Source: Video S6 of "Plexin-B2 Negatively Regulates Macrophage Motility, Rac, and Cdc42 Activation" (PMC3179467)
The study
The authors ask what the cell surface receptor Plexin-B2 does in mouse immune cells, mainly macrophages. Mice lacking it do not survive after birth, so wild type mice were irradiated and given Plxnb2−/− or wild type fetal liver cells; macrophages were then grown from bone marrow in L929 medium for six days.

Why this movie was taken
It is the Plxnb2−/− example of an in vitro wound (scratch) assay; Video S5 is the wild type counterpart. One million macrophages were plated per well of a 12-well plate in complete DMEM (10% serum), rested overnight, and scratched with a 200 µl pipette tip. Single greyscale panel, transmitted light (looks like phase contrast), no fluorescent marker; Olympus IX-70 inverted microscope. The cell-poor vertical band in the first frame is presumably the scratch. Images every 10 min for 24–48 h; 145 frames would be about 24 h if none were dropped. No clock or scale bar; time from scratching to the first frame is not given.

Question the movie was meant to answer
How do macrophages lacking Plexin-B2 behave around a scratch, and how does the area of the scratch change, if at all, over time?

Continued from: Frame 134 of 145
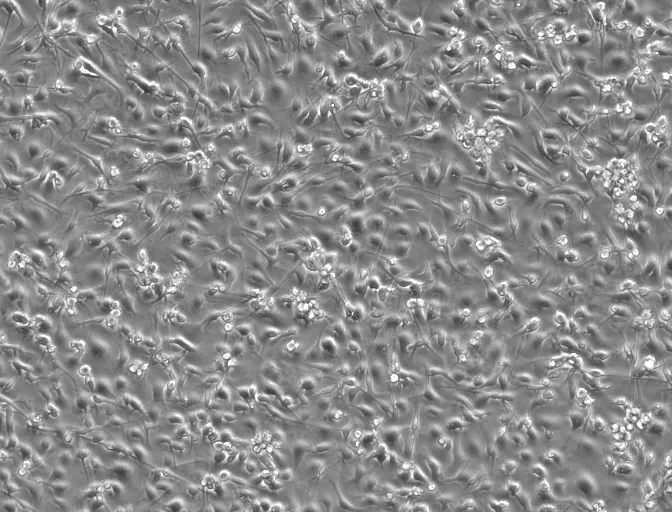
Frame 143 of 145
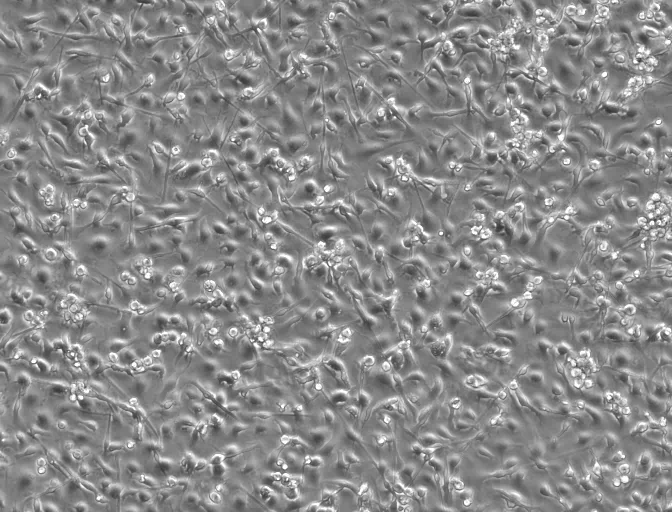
The Plxnb2−/− macrophages keep the former scratch filled over about 90 min, and spread and spindle cells still turn over without net flow. The culture that closed its gap within about 1.5 h is therefore still motile near the end of the movie, without Plexin-B2, although the particular cells that entered the scratch cannot be followed this long.

On the more heavily clumped flank, the recently fused clump stays compact for about 30 min, then flattens into a band as a fan of long, thin cells converges on it from one side. It lengthens by about 70 min and ends as a narrower column in a different orientation. Those converging cells are the clearest support yet for pulling by motile neighbours, though their contact with the clump is only inferred.

The long-lived clump near the edge of view takes in its tail within about 10 min and rounds up. It then drifts outward, meets another group by about 70 min, and is a separate compact clump again at the end. Merging again proves reversible. At mid-field, loose round cells gather into a cluster over the last 20 to 30 min.

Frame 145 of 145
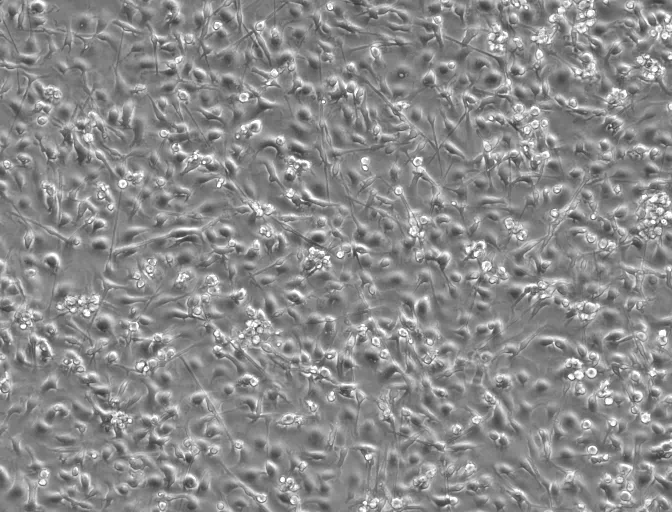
The Plxnb2−/− macrophages end the movie with the former scratch fully occupied, and their round cells still regroup in the last 20 min. At mid-field, the broad cluster contracts into a compact clump, mostly in the final 10 min. On the more heavily clumped flank, the narrow column opens into a loose string and another clump thins into separate groups, while the one near the edge of view persists. Nearby, a strung-out group gathers within about 10 min, then lies over a fan of elongated cells. This again fits motile carriers pulling on weakly adherent cells, though contact remains inferred.

Overall, these macrophages do not need Plexin-B2 to fill a scratch or to stay motile afterwards. My hours and my case against division assume 10-min intervals without dropped frames; longer gaps would mean slower movement. At the same frame the companion wild type scratch is still visibly sparser than its flanks, so losing Plexin-B2 probably speeds filling rather than merely permitting it. Round cells clump and regroup in the wild type too, so that behaviour does not itself come from losing the receptor.

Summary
Bone marrow-derived macrophages lacking Plexin-B2 crawl as individuals, probably by actin protrusion and rear retraction, without forming a coherent sheet. At the start the scratch is largely open, with a few cells inside. Separate cells enter from both flanks; bare substrate falls from about two thirds of the scratch band to a tenth by frame 7 (about 1 h), and no continuous gap is left by frame 10 (about 1.5 h). At that speed migration is the main cause, since proliferation is too slow, although spreading may contribute. Density evens out later: spread cells reach about nine tenths of flank density by frame 19, and the round cells follow more slowly.

For the remaining 22 h or so, the pattern of spread and spindle cells is almost completely rearranged from frame to frame with no net flow, and the scratch never reopens. Random motility down a density gradient, perhaps with contact repulsion, could explain both phases. Meanwhile, refractile round cells gather, split and change partners within tens of minutes on both flanks and at mid-field, probably because motile cells beneath pull on weakly adherent clumps. All times assume 10-min intervals with no dropped frames.

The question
Plexin-B2-deficient macrophages move into the scratch promptly as separate cells, and its open area falls from a continuous band to none. Frames 1, 4, 7 and 10 show this; frame 19 onward, including 55, 87, 115 and 145, shows that cover is maintained. Plexin-B2 is therefore not required for closure or for later motility.

The companion wild type movie suggests that losing the receptor speeds closure. With similar flank cover at the start, the wild type scratch band is still about 40% bare at frame 7, a fifth at frame 19 and a tenth at frame 62, and it stays sparser than its flanks to the end. The wild type scratch was wider, but even as advance per hour the mutant fills about 1.7 times more width in the first hour. In single fields of sparse cells from the same study, mutant cells also moved farther per 5 min than wild type (medians of roughly 0.8 and 0.5 µm/min). The direction is consistent, so Plexin-B2 probably restrains macrophage movement, but this is one scratch per genotype; replicate wells with matched width and delay are needed. Frame 1 is not necessarily time zero after scratching.

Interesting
1. Round-cell clumps form and come apart repeatedly, and may ride on motile cells. Wild type cells do the same at a similar pace, so this is not specific to the mutant; whether clumps are larger without Plexin-B2 is unclear, because focus and density differ between the movies. I am confident of the reversibility, moderately confident of towing, and unsure whether the round cells are alive. Sparse membrane labelling with confocal z-stacks would test contact; viability and annexin V dyes, with an uptake assay, would test death and engulfment.

2. Cells fill the gap without a coherent front and then show no net direction, suggesting density-driven random motility or contact repulsion. I am moderately confident, because individual cells cannot be followed at this interval and only average displacement was measured. After closure the two genotypes rearrange at a similar rate, so the difference may lie in entering open substrate. Sparse labelling with 1 to 2 min intervals, tracking persistence before and after closure and after collisions, would test this; replacing the medium during closure would test for a soluble cue.

3. Many cells carry long, thin processes throughout. As B-type plexins can activate RhoA in other cells, slow tail retraction is possible: macrophages without RhoA and RhoB move their cell bodies faster but retract tails poorly (PMC4848558). Confidence is low, because wild type cells show long processes too. Comparing tail length and retraction time with wild type, measuring RhoA and Rac activity and re-expressing Plexin-B2 would test it.

